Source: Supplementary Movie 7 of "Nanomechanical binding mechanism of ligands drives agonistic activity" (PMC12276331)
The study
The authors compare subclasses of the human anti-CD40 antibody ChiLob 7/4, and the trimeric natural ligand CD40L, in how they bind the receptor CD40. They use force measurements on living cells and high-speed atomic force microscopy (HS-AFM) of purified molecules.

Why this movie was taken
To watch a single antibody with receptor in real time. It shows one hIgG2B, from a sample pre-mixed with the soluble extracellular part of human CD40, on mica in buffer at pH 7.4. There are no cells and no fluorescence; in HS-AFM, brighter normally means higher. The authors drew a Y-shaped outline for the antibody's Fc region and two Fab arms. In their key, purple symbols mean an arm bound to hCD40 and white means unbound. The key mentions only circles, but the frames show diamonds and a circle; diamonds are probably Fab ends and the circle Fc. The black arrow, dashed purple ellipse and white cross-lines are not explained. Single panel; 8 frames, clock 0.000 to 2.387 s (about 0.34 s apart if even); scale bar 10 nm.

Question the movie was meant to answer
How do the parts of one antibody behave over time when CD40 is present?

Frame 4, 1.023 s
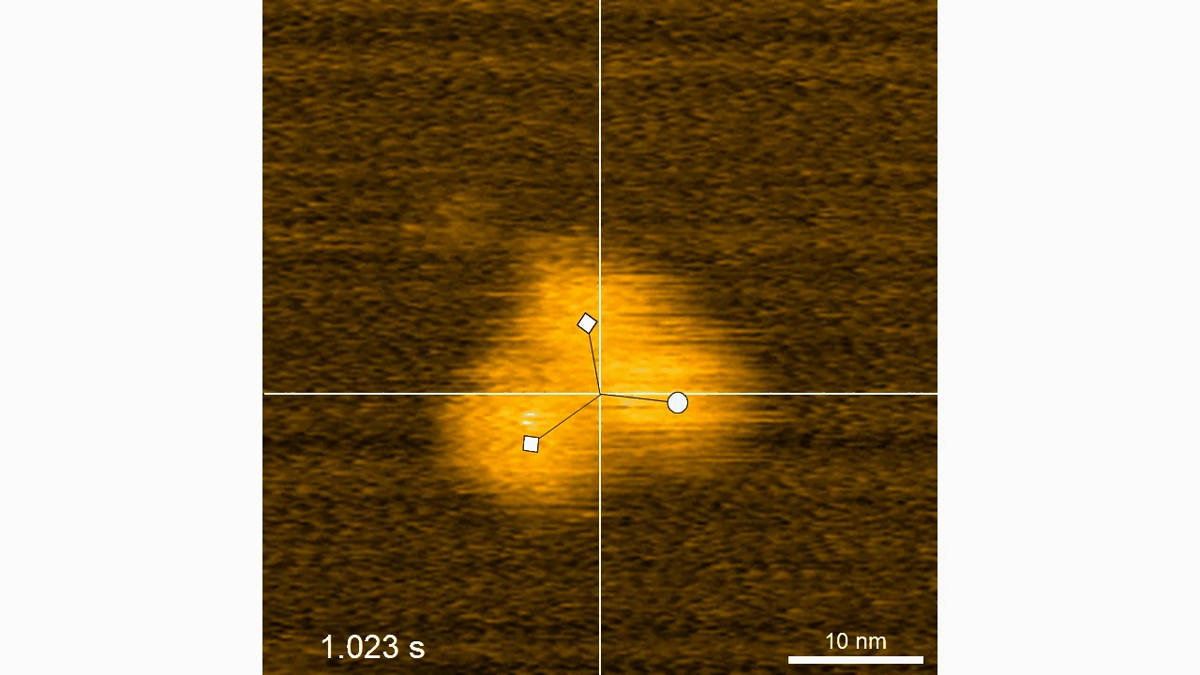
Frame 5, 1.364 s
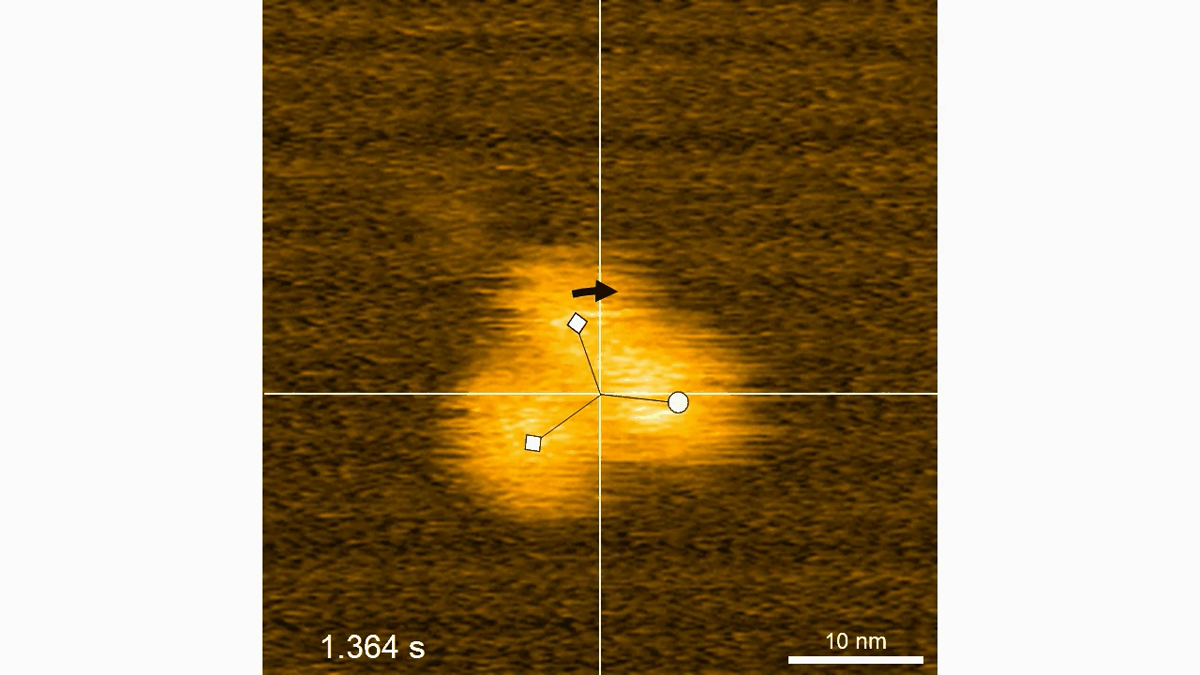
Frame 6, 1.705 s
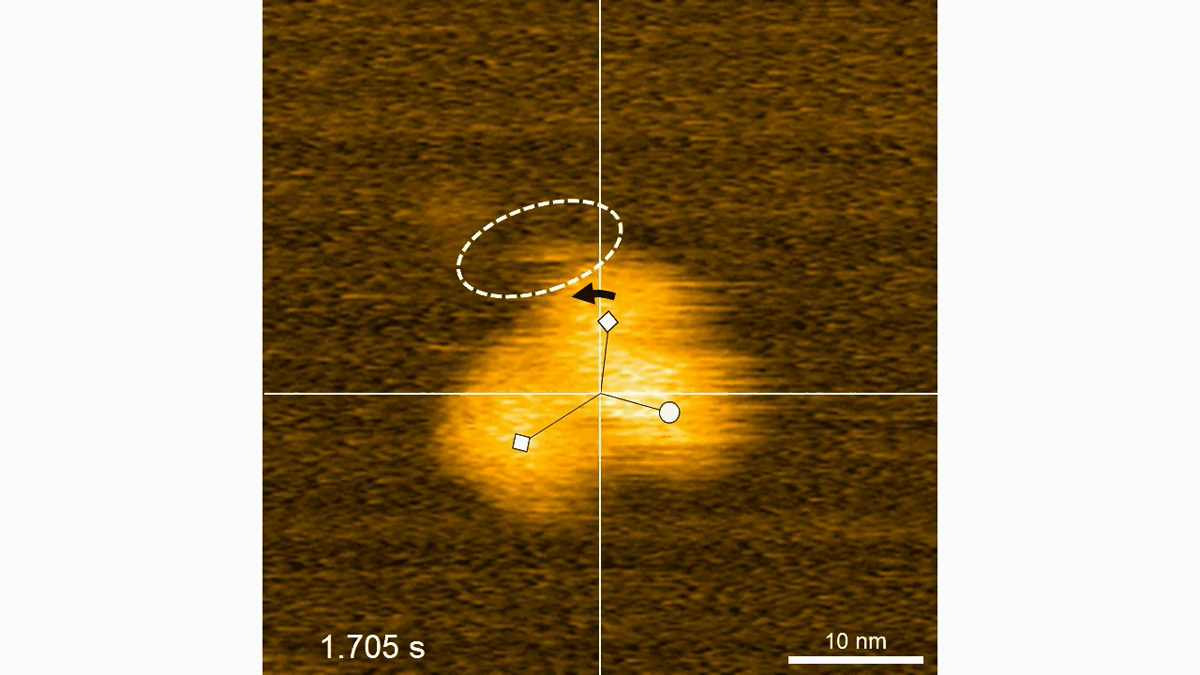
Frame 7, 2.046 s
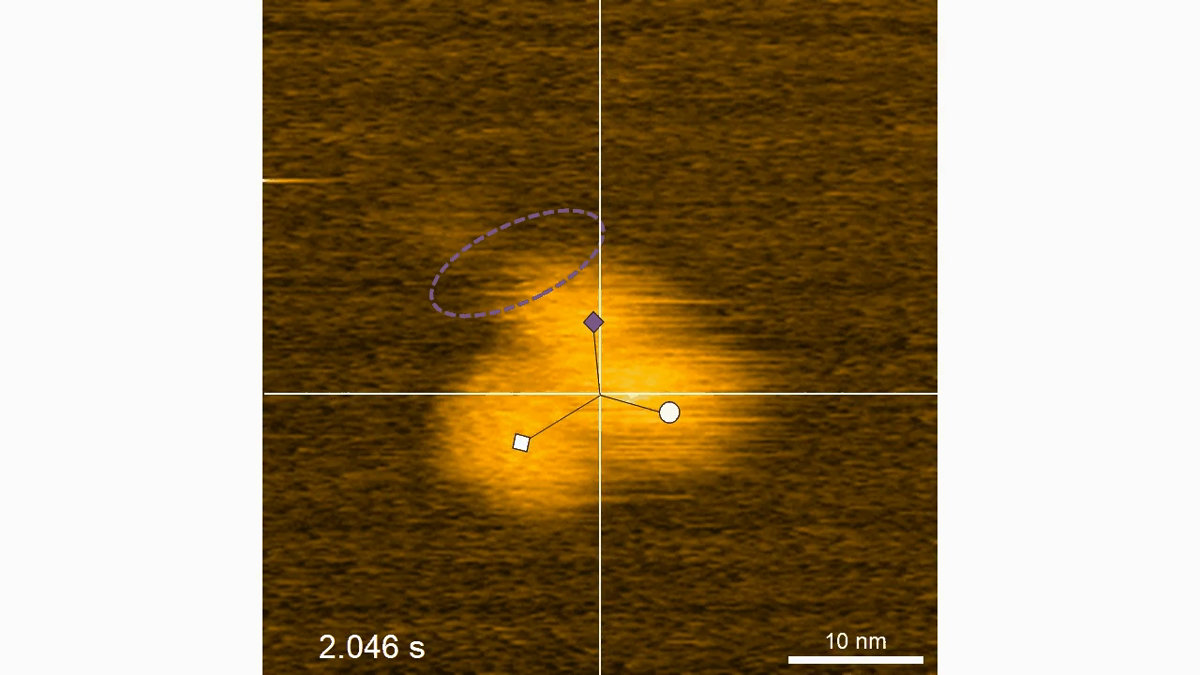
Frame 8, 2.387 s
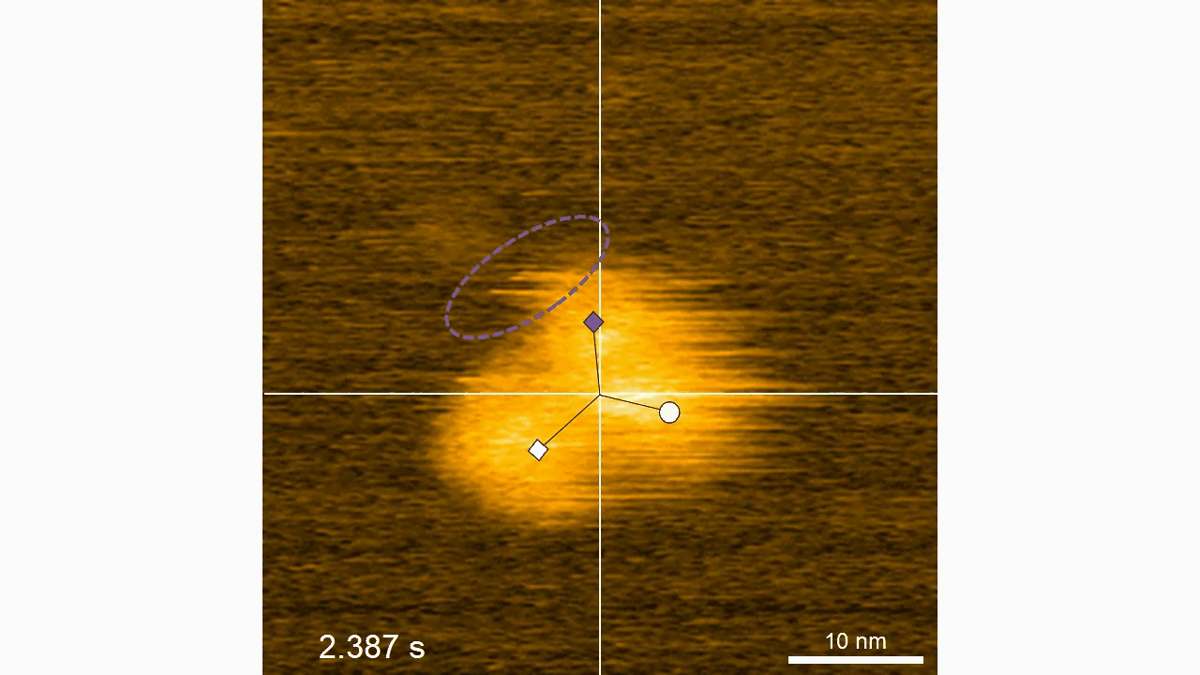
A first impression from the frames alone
The ellipse turns with the Fab almost as one body before the mark changes from unbound to bound. Seen in the annotation, read by eye from the close-ups: the ellipse centre stays about 11.5 nm from the hinge in both frames and about 27-28° from the Fab axis. The Fab turns about 11° and the bearing of the ellipse turns about 10°, and its long axis tilts roughly the same way. The earlier notes describe a Fab swinging onto a receptor lying still. The drawn geometry instead keeps the two in the same relative position. Inference: CD40 may already have been attached at 1.705 s, so binding would predate the mark; or the ellipse outlines a fuzzy edge belonging to the Fab, which must travel with it. Either reading weakens 1.705-2.046 s as a binding moment. The image signal inside the ellipse is low, so this rests mainly on where the authors drew it.

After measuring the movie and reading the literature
Receptor outline follows antibody arm, mostly as drawn
In one binding event in one movie, the outline drawn around a supposed receptor turns with the antibody arm, but the authors' own figure of what look like the same frames and the next frame do not repeat this, and the picture itself is too blurred to show whether the receptor was already attached.

The evidence is one marked binding event in one antibody, and the test that would settle it, raw height with known scan direction plus antibody-only movies, could not be run.

An antibody has two binding arms. Here one arm is marked unbound at 1.705 s and bound at 2.046 s, with a dashed ellipse beside it for the supposed CD40. The first reader noticed that ellipse and arm turn together, and suggested that CD40 was already attached or that the ellipse merely outlines the arm's own edge.

The drawing does show this. The arm symbol turns 11.4° and the ellipse 9.7°, about 12 nm from the hinge and 27-29° apart. But it holds in only 1 of 2 frame pairs: next, the ellipse moves 1.3 nm inward although the arm symbol is still. It also fails in the one published redrawing. Fig. 2f shows what look like the same frames; read by eye, the arm turns about 29° and the ellipse about 13°.

The image gives a mixed answer. The arm lobe clearly swings, by 13-25° or 2.4-3.0 nm, while the lower body stays put. The outer rim, partly inside the ellipse, is harder to follow. Its left edge scarcely moves, but its right edge retreats 2.8 nm, its top dims, and the outermost profile turns about 12°. So the rim turned somewhere between 0° and 12°, less than the lobe, but joint motion is not excluded. The ellipses gain no height after the mark.

Movie 4 shows that the marks are not arbitrary. There, a separate spot is seen in 4 of 4 frames checked; the gap to the arm is empty in both white frames and bridged in both purple ones. In Movie 7 no such empty gap is visible even in the white frame, though overlays and a broad molecule hamper the test. This makes the exact moment of binding uncertain.

My best explanation, at about 0.65, is that the near-rigid co-rotation comes from placing outlines by eye. The rim itself could be CD40 on mica, CD40 already held by the arm, or the arm's own edge caught during a swing; asynchronous scanning is a known source of such distortion. Cause and identity are untested. Near-constant drawn offsets in Movies 3 and 4 do not decide it, because a bound receptor would also keep its offset.

The paper reports the arm movement with association, and a referee questioned what had moved. I found no stated rule for calling an arm bound in the passages read. What remains is a caution about one annotated event, not a finding about antibodies.

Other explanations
What the rim could be (these compete with one another; several are compatible with hand-placed outlines):
1. CD40 already attached and carried by the Fab. For: drawn offset, outer profile turn about 12°, no empty gap in frame 6. Against: Fig. 2f, lobe turns more than rim. About 0.15.
2. Authors' reading: CD40 on mica, Fab swings back to it. For: rim left edge nearly static in frames 5-7, dim shoulder in Fig. 2f, marks follow gaps in Movie 4. Against: similar rim already in frames 2-5, no separate peak in frame 7. About 0.35.
3. Edge or tip of the Fab itself, blurred or caught mid-swing by line scanning. For: 40 px edge jump between adjacent bands in frame 6; asynchrony is known. Against: scan direction unknown; the paper marks CD40 there. About 0.40.
4. Other, including the faint upper-left patch being the real CD40. It is stationary in all 8 frames but mostly outside the ellipses. About 0.10.
Whole-molecule drift: lower body 0.5 px, below 0.05.

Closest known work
PMC12276331 (source, opened): nearest; same event, reported as Fab swing with CD40 association. Left as new: only that the two drawings of the event disagree and that co-rotation in one is not reproduced in the other.
PMC7592071 (opened): HS-AFM frames combine data from different times and can miss, duplicate or distort moving parts. Same: possible reason for a rim and lobe that disagree in one frame. Differs: method paper, no antibodies.
PMC6697678 (opened): IgG1 on FcγRIIIa by HS-AFM, binding judged from spots appearing or disappearing. Same: single-IgG binding. Differs: Fc receptor, dwell times, nothing on Fab-antigen co-rotation in the passages read.
PMC7305102 (abstract opening only): IgG conformations on DNA-origami epitopes; defined epitope positions.
PMC7496922 (abstract opening only): the scanning tip can disrupt monodentate binding; a lead only.

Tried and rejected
Whole-molecule drift (0.5 px) and repeated frames: rejected. Extra height after the mark: none. "The rim is static": I first leaned on the 0 px band shift and left edge, but right edge, dimming and outer profile disagree, so this is withdrawn as a firm result. The abrupt lower boundary of the jump (3 px at y315-335) is not relied on, as left edges taper gradually. "Marks are arbitrary": rejected by Movie 4 gaps. The 64° to 116° angular peak and the 5 to 6 rotation fit, which hit its -40° limit, were not used. First Movie 3 outline fit returned nothing, redone. Movies 5 and 6 not measured. Values are display colour sums, not nanometres. All 40 calls were used before this revision, so no further test could be run.

